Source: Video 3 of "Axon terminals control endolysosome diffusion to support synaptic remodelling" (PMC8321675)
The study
The authors image endolysosomes (acidic digestive organelles) inside olfactory sensory neurons of living Xenopus tropicalis tadpoles, and measure how they move in axons and axon terminals, normally and during synaptic remodelling.

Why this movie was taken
It is part of the basic description of organelle movement, in the glomerular region of the olfactory bulb, where the axon terminals lie. The tadpole is from the zHB9::GFP line (GFP in a subset of olfactory sensory neurons), anaesthetised and embedded in agarose; no remodelling treatment is mentioned for this movie. Lysotracker deep red, which accumulates in acidic organelles, was put in the nasal cavities 18-24 h before imaging. The frames are a single grey channel with inverted contrast, so dark spots should be lysotracker signal; GFP is not evident. Single confocal plane, about 122 × 75 µm, 235 s in total; the caption gives 0.9 Hz, the methods 0.8 Hz (about 1.25 s per frame). The methods describe x-y drift correction, which may explain shifting or tilted blank image edges. No printed clock or scale bar.

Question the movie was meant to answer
How do acidic organelles in the glomerular region move over a few minutes, and what kind of motion is it?

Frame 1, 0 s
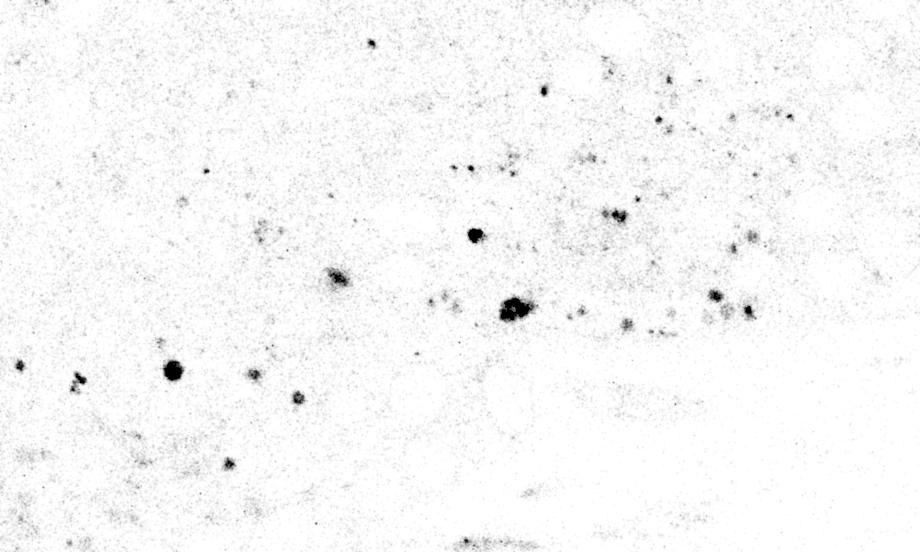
Olfactory sensory neurons send axons from the nose into the olfactory bulb, where their terminals gather in glomeruli and synapse onto bulb neurons. Most degradation in neurons is completed near the soma, so terminals depend on traffic of endolysosomes: proton pumps acidify these organelles, and in other axons dynein carries them along microtubules toward the soma while kinesins carry them outward. Lysotracker becomes trapped in their acidic lumen. Because the dye was given in the nose many hours earlier, the labelled organelles here probably belong largely to sensory axons, though without visible GFP no single organelle can be assigned to a cell. The recording asks whether they travel, jitter in place or stay anchored.

At the start, the glomerular region holds a sparse, uneven population of acidic organelles. Many are isolated puncta of about 1 µm or less, as expected for single endolysosomes, and a few lie in short rows that could follow an axon. Others form larger bodies, including a lobed cluster about 4–5 µm across that looks like several organelles packed together, perhaps in a terminal swelling or a phagocytic cell. Rounded, unlabelled patches between them are probably cell bodies that took up little dye. Fainter puncta may be less acidic, less loaded or out of focus. One frame cannot yet show which are mobile.

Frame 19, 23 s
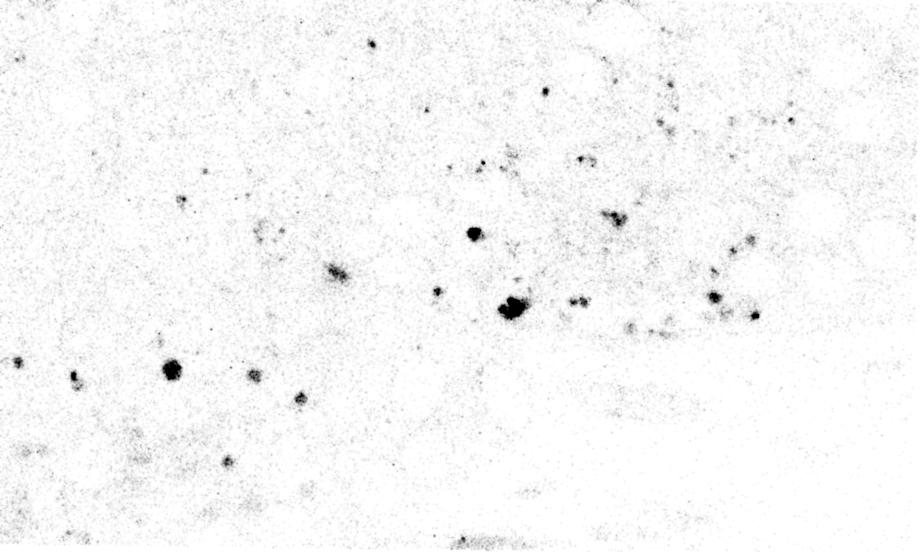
Over these 23 s most of the acidic organelles behave as if confined: they shift and reorganise locally, and none can be followed on a long run. The largest bodies barely move, as expected if they are tethered, crowded inside a swelling, or too bulky to be hauled along a thin axon. The lobed cluster also stays put while its outline changes slightly, so its component organelles may be jostling, and the small group near the far-left organelles rearranges within about 1–2 µm.

Smaller endolysosomes are livelier. One in the short row appears to step about 1.5 µm, and one at the far end of the glomerular region shifts about 1 µm while its larger neighbour holds still, so drift is not the cause. Brief motor pulls or cytoplasmic agitation could do this. Beside the lobed cluster, several faint puncta give way to one compact, stronger punctum. This could be clustering, but movement through the focal plane is equally plausible, so fusion cannot be claimed.

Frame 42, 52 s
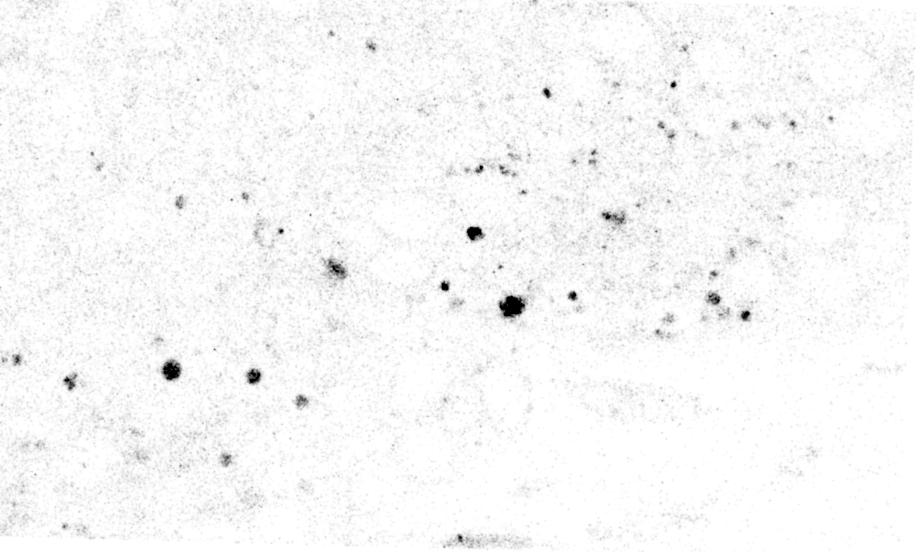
The endolysosomes still behave as a mostly confined population, and none makes a sustained run that I can follow, although fast transits or runs out of the plane could be missed. The largest bodies stay in place for the whole interval. The lobed cluster becomes slightly more compact, and the hazier multipart body nearby changes from triangular to elongated between about 33 and 38 s, so their components are probably jostling within a shared compartment.

Smaller organelles wander more. One at the far end of the glomerular region ends about 1.3 µm closer to its nearly stationary neighbour, but it gets there with a pause and a small reversal. Short, alternating motor pulls or loose tethering could explain this. The far-left group also rearranges again.

On either side of the lobed cluster, small organelles fade and return within 10–20 s. This favours movement through the focal plane over repeated loss and recovery of acidity, and weakens the case for clustering at 23 s.

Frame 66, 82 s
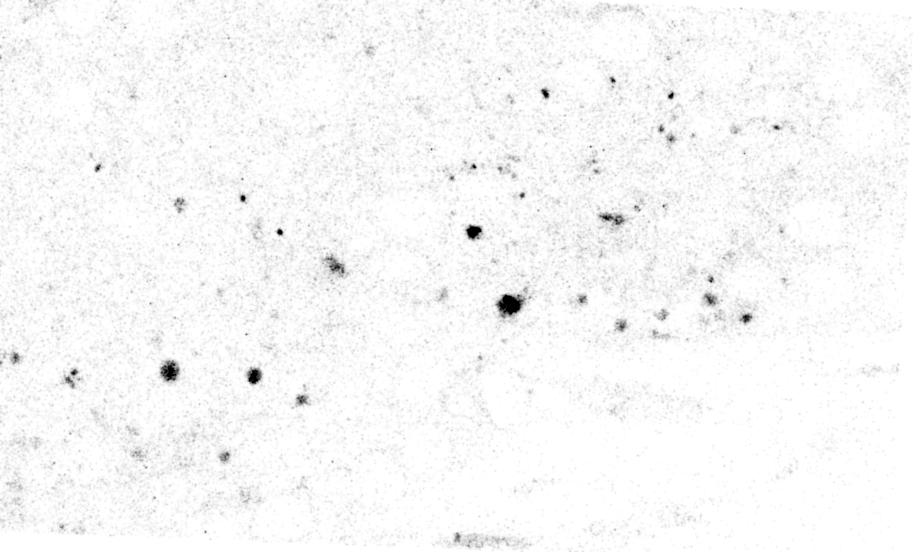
Slow, stepwise movement now stands out among the small endolysosomes, while the largest bodies remain anchored. Beyond the multipart body, one organelle closes about 2 µm on a fainter neighbour that holds its place. It steps about 1.4 µm by 61 s, pauses until about 71 s, then moves on. Another, isolated near the upper margin, creeps about 1 µm relative to its nearest neighbours, pausing between about 62 and 72 s. Their net speeds, about 0.03-0.07 µm/s, are well below the 0.3-0.5 µm/s averaged by moving autophagic vesicles in rat optic nerve (PMC11134632), so brief motor pulls against a tether are a plausible cause.

The organelle on the left of the lobed cluster shifts about 1 µm toward it by 62 s, then weakens. At 72 to 77 s the cluster bears a small side lobe, which is gone by 82 s. The organelle may have docked, but a component moving within the cluster fits equally well.

The far-left group loosens into three puncta, favouring clustering over a single fused organelle. Two other organelles appear at 72 s without visible approach paths; entry into the focal plane, or a slight focus change, is likelier than sudden acidification.

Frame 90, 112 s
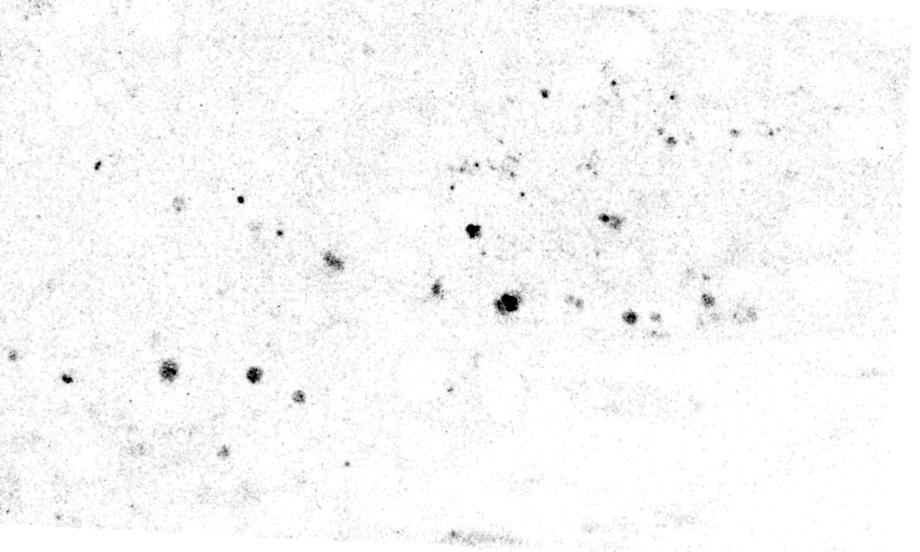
Most acidic organelles remain confined, but near the upper margin one small endolysosome appears to shuttle along a line. A faint punctum travels about 2.8 µm away from the organelle that crept earlier between 83 and 90 s, at roughly 0.4 µm/s. A punctum waits there until about 98 s, then returns almost as far by 110 s at about 0.25 µm/s. Bidirectional movement along one line suggests opposing motors on a shared track, probably in one process, though the punctum is weak enough that two organelles could have used the same path. The organelle that crept earlier now holds nearly still.

Right of the lobed cluster, a larger endolysosome hardly moves until 92 s, then ends about 1.5 µm away by 107 s, while the cluster stays in place. Its signal strengthens before and during the step, so it probably also rises into the focal plane.

The far-left group draws together from three puncta into one compact spot. Having loosened earlier, it looks more like reversible clustering than fusion. Next to the lobed cluster, an organelle is sharp at 87 s, diffuse for about 20 s, then distinct again at 112 s near its old site. This makes the docking suggested at 82 s less likely and favours movement in depth.

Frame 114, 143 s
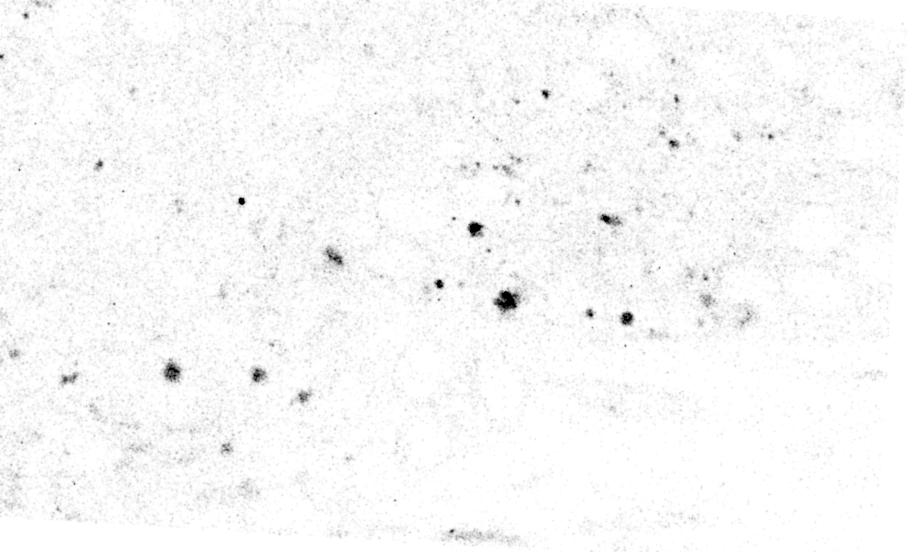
The acidic organelles still behave mainly as a confined population: anchored large bodies surrounded by small endolysosomes that separate, regroup and probably cross the focal plane. Just left of the lobed cluster, one diffuse organelle resolves into two weak puncta roughly 2-3 µm apart by 118 s. They blur and reappear, and by 143 s a single compact punctum lies within about 1 µm of the starting place. The far-left group also opens into two puncta from 123 s, strengthening the case for reversible clustering over fusion.

Right of the cluster, the larger endolysosome that stepped away drifts back about 1 µm by 136 s, as expected if it is loosely tethered. Between it and the cluster, two smaller organelles are now distinct, about 2.5-3 µm apart; both are sharp at 133 s, and only one remains clear by 143 s.

Near the upper margin, a punctum appears by 115 s, holds still and is gone by 133 s, which suggests passage through the plane. Beyond the multipart body another appears at 139 s and has moved about 1 µm by 143 s, so it may be starting a run.

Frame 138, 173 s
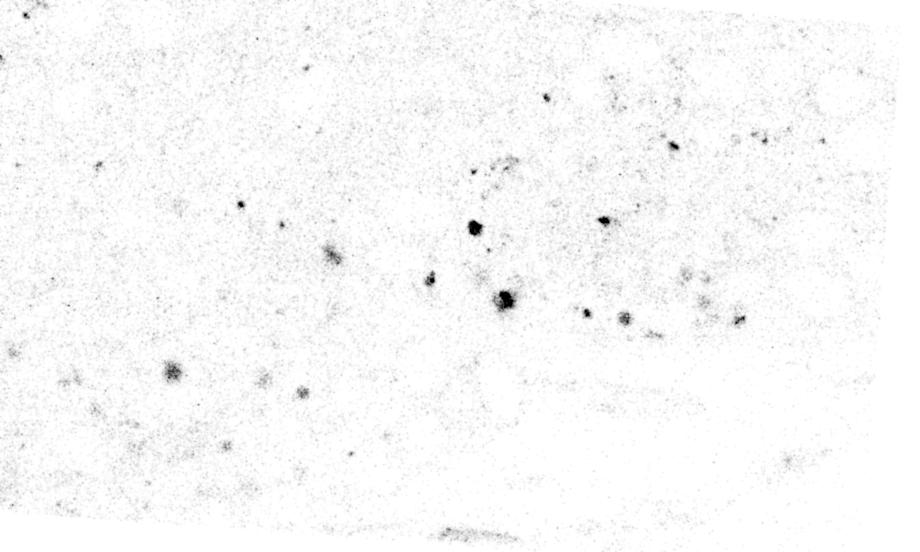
One small endolysosome now makes the clearest directed run so far. Having just begun to move beyond the multipart body, it travels a nearly straight 5 µm toward the far end of the glomerular region between 143 and 149 s, about 0.8 µm/s, then fades; a weak punctum remains for several seconds just ahead on that path. So straight a path at this speed is hard to explain by jostling and fits motor transport, probably along an axon; moving autophagic vesicles in rat optic nerve average 0.3-0.5 µm/s (PMC11134632). Without an axon marker, the direction relative to the soma is unknown.

Most other organelles stay confined. The organelle just left of the lobed cluster edges about 1.3 µm away from it, mostly before 163 s, and at 158 s briefly resolves into two puncta, so a small group is probably loosening and regathering. Right of the cluster, a small organelle fades and returns twice while its larger neighbour stays visible, so local movement in depth is likelier than a general focus change.

In the lower-left part, one larger body becomes diffuse and the far-left group dims, while at the opposite end a hazy organelle sharpens from 148 s. Leaving and entering the plane is the simplest reading, though partial loss of acidity or bleaching cannot be excluded for those that dim.

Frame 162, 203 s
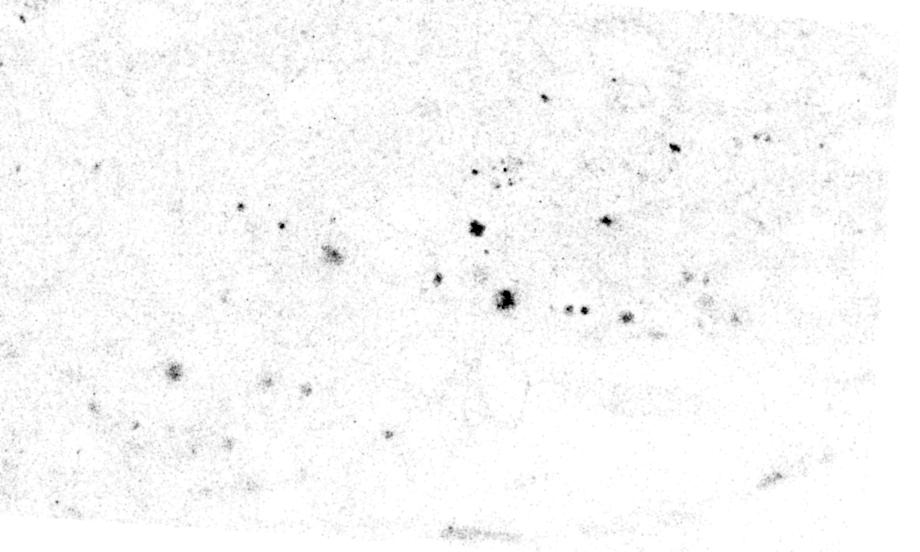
The acidic organelles remain mostly confined, and the two large central bodies, including the lobed cluster, stay anchored while small neighbours rearrange. Just left of the cluster, the endolysosome group opens into two puncta by 178 s, about 3 µm apart at 188 s. The stronger one comes about 1.5 µm closer to the cluster by 190 s, then retreats by more than 1 µm by 203 s. Its partner is sharp about 2 µm away at 201-202 s and has faded a second later, while the first holds its place, so departure from the plane is likelier than merging. Excursion and return suit loose tethering with brief pulls.

Right of the cluster, an organelle vanishes at 178 s and returns by 183 s while its larger neighbour stays visible. At 203 s two distinct puncta lie 2 µm apart, supporting at least two small organelles that alternate in visibility. Above the cluster, a hazy group resolves into several puncta, probably as its members shift in depth.

In the lower region, one punctum disappears after 178 s and another is clear 5-6 µm away at 188 s. A fast run is possible, but a faint spot already occupied that site at 173 s, so alternating focus is likelier.

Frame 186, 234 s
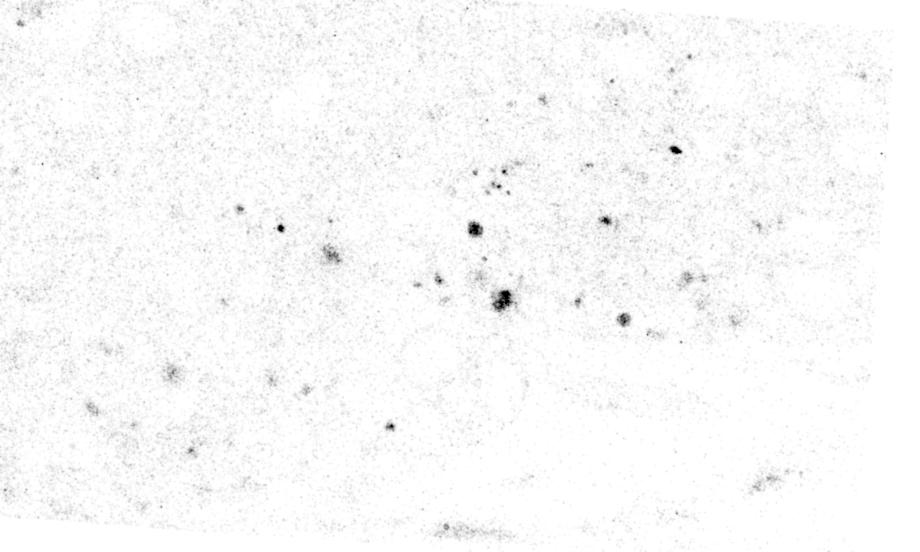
Over the final 31 s the endolysosomes keep shuffling within small territories, while the large bodies stay anchored. Right of the lobed cluster, two organelles draw from about 2 µm to 1 µm apart by 208 s, then separate to about 2.5 µm by 214 s; this brief approach did not end in lasting fusion. Three puncta are distinct there at 229 s and only one weak one at 234 s, so this small group probably holds at least three organelles that flicker in and out of view.

The group above the large bodies repeatedly rearranges within about 5 µm, suggesting a shared confined space such as a swelling or cell process. Just left of the lobed cluster, weak companions reappear by 234 s, about 3 µm from the persisting punctum. An isolated lower organelle shifts about 1 µm as its signal waxes and wanes, so it probably also moves in depth.

Across the movie, confined motion with occasional slow steps predominates, and directed travel such as the 5 µm run after 143 s is rare. Tethering, crowding and brief motor pulls are plausible, though unproven, causes; runs out of the plane would have escaped notice.

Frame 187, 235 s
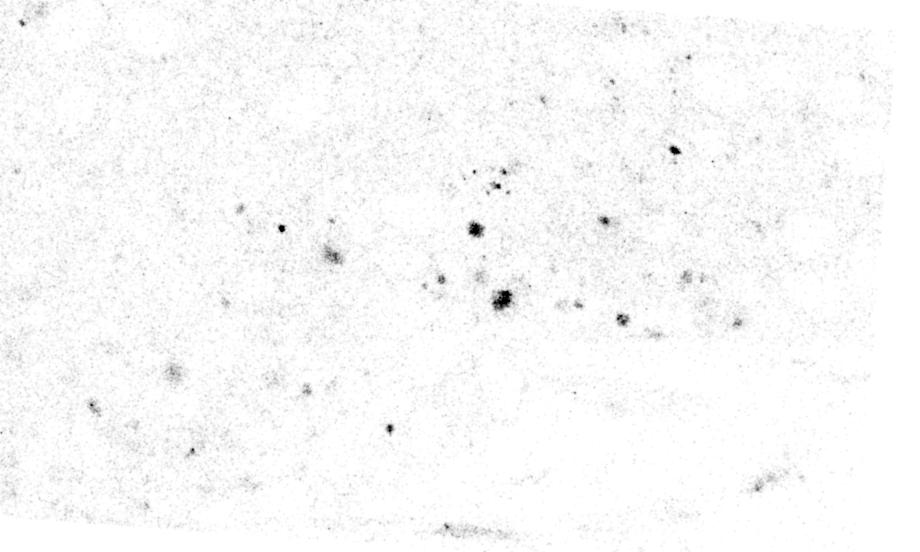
Little changes in this last step of about 1 s, which is a useful measure of how far the endolysosomes move between consecutive frames: those clear in both typically shift only 0.1-0.2 µm. The large bodies and the lobed cluster hold their positions, and the group above them keeps nearly the same arrangement, so its regrouping takes place over seconds or longer.

Right of the lobed cluster, a hazy organelle becomes visible again about 2 µm from the persisting punctum. The apparent loss of its neighbours at 234 s therefore need not mean that they had left; slight movement in depth or weak, noisy signal is enough. Left of the cluster, a weak companion seems to lie up to 1 µm closer to its partner, but that is too near the flicker to count as a step.

The movie thus ends with acidic organelles mostly confined, after many slow, short displacements and only rare directed runs. Tethering or crowding in terminals could explain this, but a single plane without a cell marker cannot show which.

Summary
Olfactory axon terminals depend on traffic of acidic endolysosomes: proton pumps keep these organelles acidic, and in other axons dynein and kinesin carry them along microtubules. Here most labelled organelles stayed within territories of a few micrometres for 235 s. Two large central bodies persisted; the lobed cluster became more compact, and the two ended about 0.9 µm closer together. Other distances nearby shrank by a similar fraction, so this probably reflects slow tissue deformation. Small organelles moved more. One beyond the multipart body crept about 2 µm toward a neighbour between 52 and 82 s. The organelle left of the cluster went about 1.3 µm away by 163 s, came about 2 µm closer by 190 s and partly retreated by 203 s. Directed travel was rare: a faint punctum apparently shuttled nearly 3 µm out and back between 83 and 110 s, and another ran about 5 µm between 143 and 149 s at about 0.8 µm/s. Several lower-left organelles, including a large body, weakened together by 235 s while one beyond the multipart body strengthened. This favours a shift in focus over lost acidity, with some bleaching likely.

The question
Largely answered for movement in the plane. The acidic organelles mostly show confined, back-and-forth motion. Among those that could be followed for at least about 35 s, the typical range was 1.7 µm, and mean squared displacement grew far more slowly over 1-10 s than free diffusion predicts. Position noise exaggerates this, and such tracks favour bright, slow organelles. A later preprint on olfactory axon terminals gives typical diffusion coefficients of 0.05-0.2 µm²/s (PMC13105055); diffusion in that range would rarely produce the straight run at 143-149 s, which fits motor transport better. Tethering or crowding with brief motor pulls is plausible but not demonstrated. Organelles often faded and returned, so some apparent steps may join different organelles, and runs out of the plane were missed. Without visible GFP, the movie cannot give transport direction relative to the soma or the cell of origin.

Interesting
1. The large bodies, about 2-4 µm across, may be organelle clusters in terminal swellings, or phagosomes in microglia digesting axon debris. I am confident of the persistence of the two central ones, not of their identity. Imaging with GFP axons and a microglial marker, followed by electron microscopy, would distinguish these.

2. Near the upper margin, a punctum appeared to move out along a line between 83 and 90 s, wait, and return between 98 and 110 s. One organelle may have switched between opposing motors on a single axon. Confidence is moderate, because it is faint and two organelles could share the path. Faster imaging with labelled axons, with and without dynein inhibition, would test this.

3. Left of the large bodies, several small puncta form an arc about 2.5-3 µm wide around a paler centre. It is present from 0 s and fades over roughly the first 110 s, so it is not noise in one frame. It could be small endolysosomes around a phagosome, or around an unlabelled organelle; chance grouping is also possible. Confidence in its meaning is low. LAMP1 labelling with a pH sensor in volume imaging would check.

